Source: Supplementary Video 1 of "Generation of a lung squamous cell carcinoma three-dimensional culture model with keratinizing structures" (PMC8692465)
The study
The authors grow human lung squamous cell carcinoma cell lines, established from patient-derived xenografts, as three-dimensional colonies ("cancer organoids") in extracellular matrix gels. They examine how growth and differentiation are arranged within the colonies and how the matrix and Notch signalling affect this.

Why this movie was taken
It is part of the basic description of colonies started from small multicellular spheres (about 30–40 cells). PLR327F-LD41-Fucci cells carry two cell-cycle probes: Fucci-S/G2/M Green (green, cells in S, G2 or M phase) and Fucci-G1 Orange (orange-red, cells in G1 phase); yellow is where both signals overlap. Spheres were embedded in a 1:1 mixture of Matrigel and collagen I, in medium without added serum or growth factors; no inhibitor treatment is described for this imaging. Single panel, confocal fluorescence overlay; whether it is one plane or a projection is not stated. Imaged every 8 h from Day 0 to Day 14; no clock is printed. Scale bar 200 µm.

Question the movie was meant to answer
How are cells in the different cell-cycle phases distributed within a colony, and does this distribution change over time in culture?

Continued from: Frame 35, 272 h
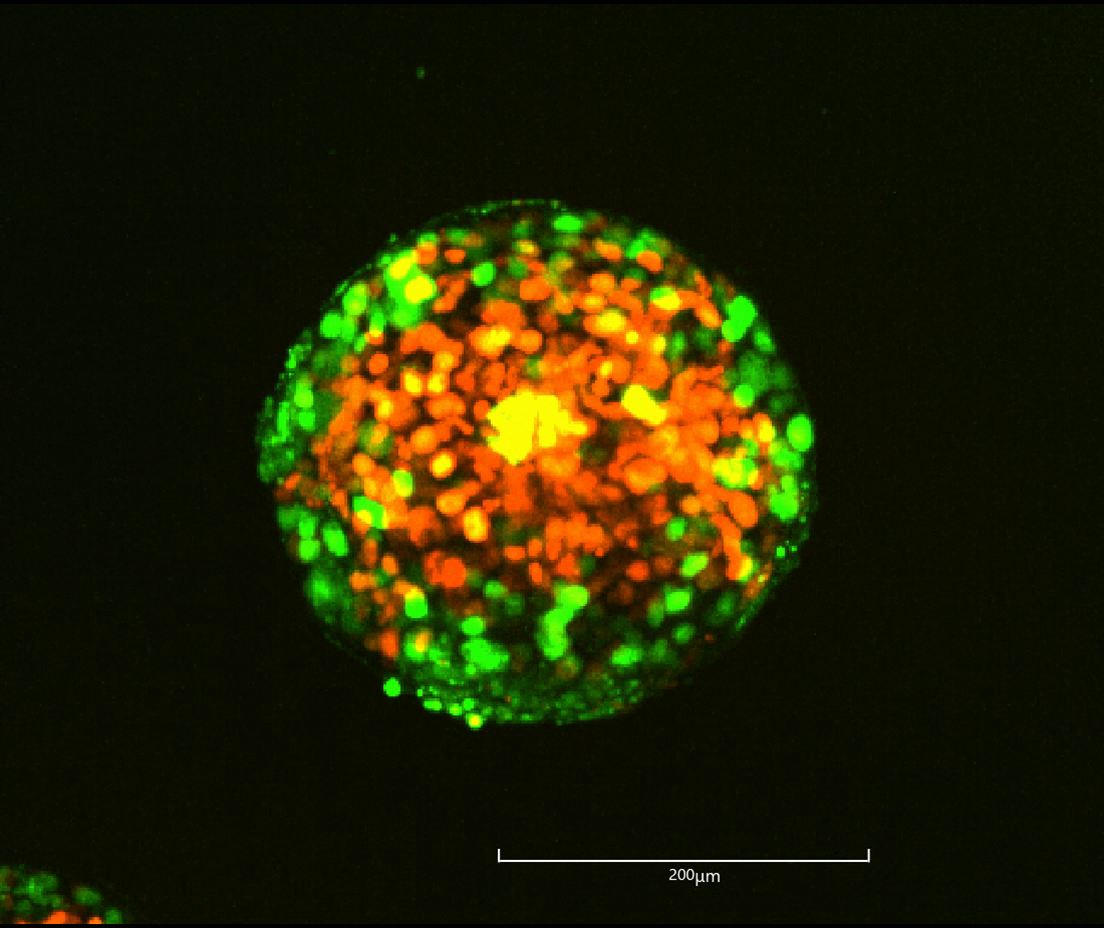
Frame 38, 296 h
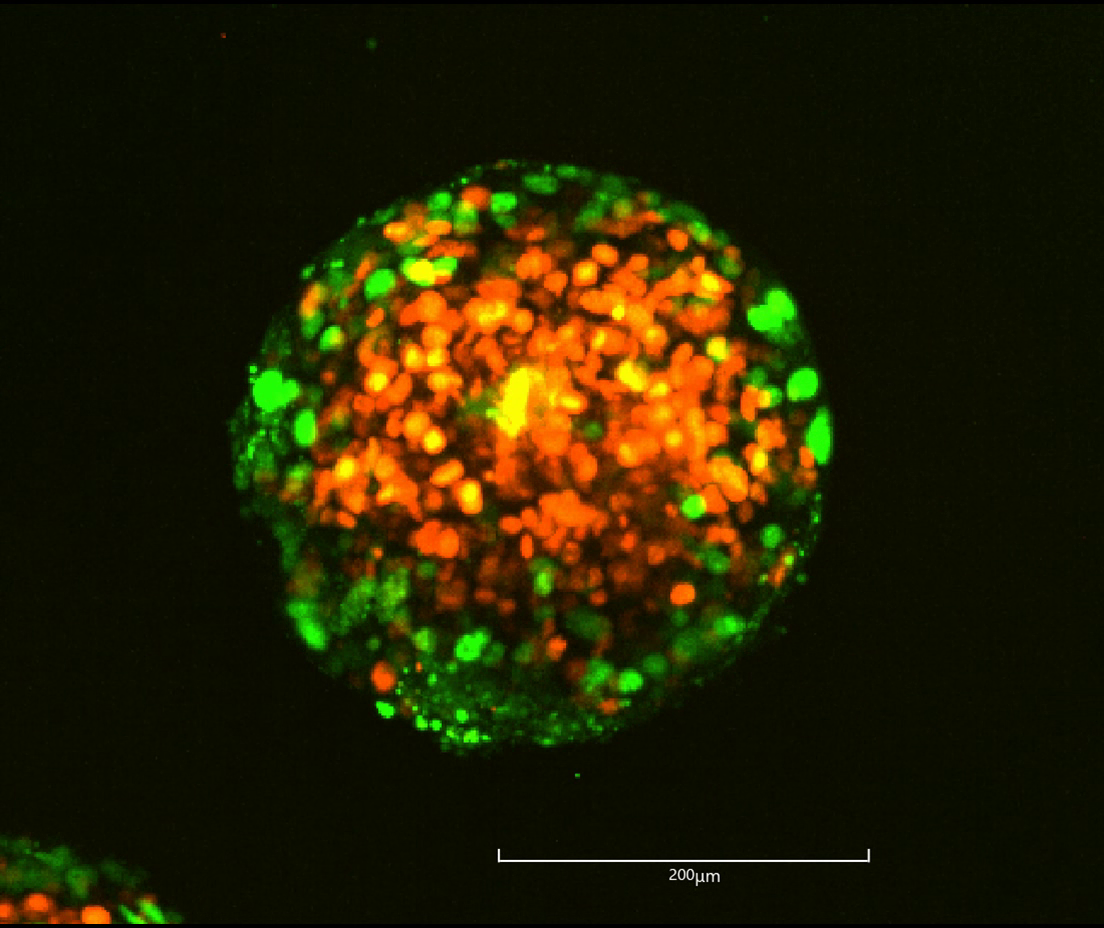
The colony continues to grow mainly from outside its G1 core, and the core itself gives evidence for this. Mean diameter rises from about 292 to 321 µm, yet recognisable interior nuclei keep the same arrangement and don't spread apart at all, as they would if growth were uniform. Many retain the G1 probe throughout the 24 h, consistent with prolonged G1 or cell-cycle exit; differentiation is not reported.

The S/G2/M rim becomes sparser still, from about 28% to 19% of the outer 25 µm, especially along the upper flank and lower part, leaving brighter bodies on both flanks. The loss is gradual, so a slower cycle or lasting exit in many rim cells fits better than one shared mitosis, though focus could contribute; continued expansion argues against a general growth arrest.

The central dual-probe mass shrinks from about 280 h to a narrow strip, with G1-probe nuclei exposed beside it, and its neighbour dims by 296 h. Permanent stalling of the whole cluster now looks less likely; loss of S/G2/M probe, cell loss or movement of overlying cells could explain the decline.

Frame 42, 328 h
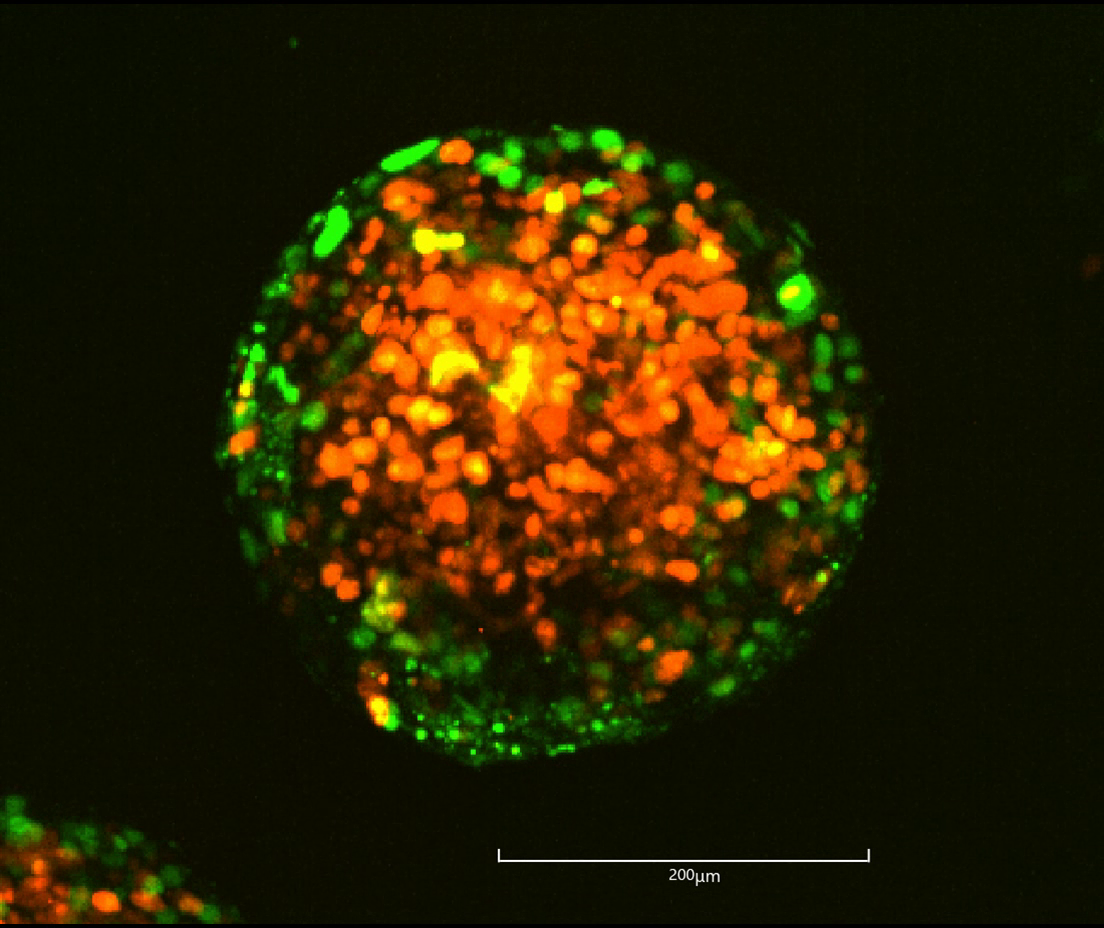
The colony keeps growing from its surface around a largely stable G1 core, although S/G2/M cells keep dwindling in the rim. Mean diameter rises from about 321 to 351 µm in 32 h, close to its long-term pace. Recognisable G1 nuclei in the core shift together as a block but do not move apart, so expansion lies outside them, as expected if few core cells divide.

S/G2/M cells partly refill the upper rim at 304 h and hold there, but the whole outer 25 µm only pauses near 18–20% until 312 h and then falls to about 13% by 328 h, while distinct G1 nuclei there become more numerous. Bright cells on one flank dim by 328 h, and two on the upper flank stretch along the surface, perhaps flattened between the gel and the expanding colony. Rim cells are probably cycling more slowly or leaving the cycle, though focus could contribute.

The remaining central dual-probe strip lasts throughout, so long stalling or stacked nuclei remain plausible for that part, while its former neighbour loses its dual signal by 312 h. A second dual-probe body brightens beside the strip by 312 h and persists. Some core cells may therefore still re-enter S phase, though brightening alone doesn't show that they divide, and overlying S/G2/M cells could contribute.

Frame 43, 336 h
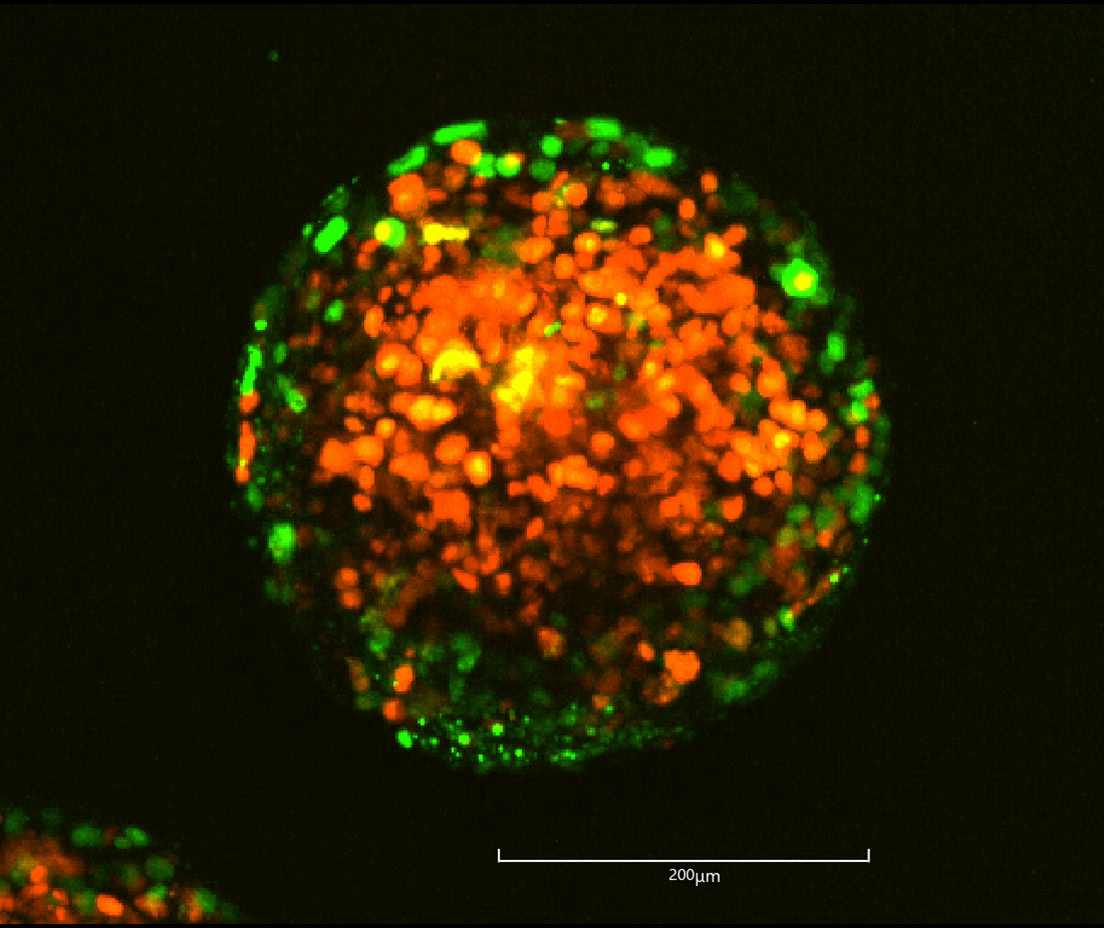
At day 14 the cells still in S/G2/M lie mainly at the surface, around a broad and largely settled G1 core, but they are few: about 12% of the outer 25 µm. Mean diameter rises only from about 351 to 356 µm, too small a step to show a real slowdown. Recognisable core nuclei keep their arrangement and G1 probe, as expected if few divide.

Rim cells still change: an elongated S/G2/M cell appears at the upper surface as a neighbouring one dims. G1 nuclei on one flank also lie flattened along the edge, so matrix contact alone does not ensure cycling. G1 probe saturates in most core G1 nuclei but in fewer than half at the rim. In cultured mouse epithelial cells and lymphocytes, a brighter G1 probe marks quiescence (PMC3774768), so the core may be quiescent, although stacked nuclei would also look bright.

One dual-probe body near the top loses most of its signal, while both central ones persist, so dual signal has no single lifetime. A large S/G2/M body on the other flank encloses a round dual-probe centre, perhaps overlapping nuclei or one cell inside another.

Over 14 days, early mixed cycling gave way to a proliferating shell around a G1 core, and the shell then lost much of its S/G2/M signal; whether the core is differentiated, quiescent or nutrient-limited remains unresolved.

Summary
This lung squamous carcinoma colony builds a cycling shell around a core of cells in prolonged G1, without added serum or growth factors; later the shell itself loses much of its S/G2/M signal. At 0 h the sphere, about 60 µm across, is mostly G1. By 48 h S/G2/M and dual-probe nuclei are mixed through it, suggesting broad cell-cycle entry. Sorting begins near 72 h and is clear by 144 h, when S/G2/M nuclei crowd the rim and G1 nuclei collect inside; the G1 interior is broad by 224 h. S/G2/M-only cells fill nearly 40% of the outer 25 µm at 248 h, about 19% at 296 h and 12% at 336 h, with only a brief, partial recovery near 304–312 h. G1 signal and specks in the gel do not dim in parallel, so general light loss is unlikely, though focus could contribute. Colony diameter still reaches about 356 µm, roughly a 200-fold gain in volume if spherical. Rim divisions probably supply most late growth and leave daughters behind in G1, but I could not trace lineages.

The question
S/G2/M cells come to occupy mainly the outer layer and G1 cells the interior, and this distribution changes with time. It is mixed at 0–48 h, partial from 72 h, clear by 144 h and dominated by a broad G1 core at 224–336 h, with the S/G2/M rim itself thinning from about 256 h. The movie answers this clearly for this colony as a trend, although G1 cells at the rim and dual-probe cells inside make the zoning imperfect. A neighbouring colony shows similar zoning late on, but only its edge is visible. In pancreatic-cancer spheroids, S/G2/M cells extend about 120–150 µm inward (PMC3598667). Here zoning is clear when the colony's radius is only about 80 µm, so severe nutrient shortage seems a less likely cause than matrix or cell–cell signals, but the movie does not separate them. Light loss with depth and an unstated plane or projection limit exact proportions, and neither differentiation nor its cause is shown.

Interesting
1. Surface-limited growth: from about 96 h diameter rises by roughly 1 µm per hour while the cycling layer stays thin. From 192 to 336 h recognisable core nuclei spread apart by less than about 10%, although the colony widens about 1.7-fold. Few core cells probably divide, and why expansion holds its pace while S/G2/M signal falls is unexplained. I am fairly confident of the stable core; EdU pulse-chase with lineage tracing would test it, and releasing core cells into fresh gel would show whether arrest is reversible.

2. Persistent dual-probe cells: one body beside the central cluster keeps both probes from about 200 to 304 h, and a central strip first seen within the cluster near 248 h lasts to 336 h. They could be stalled at S-phase entry, polyploid, or simply stacked nuclei. My confidence is low; optical sectioning with DNA content and EdU would distinguish these.

3. A granular pole: the mass that appears at the lower edge at 48 h flattens into granular specks by about 168 h, and speckled material stays at that pole to 336 h. Round, bright bodies join it near 248 h as a large S/G2/M mass beside it breaks up. Repeated local shedding or death is possible, as is autofluorescent debris. My confidence is low; cleaved caspase-3 staining and probe-free colonies would test it.

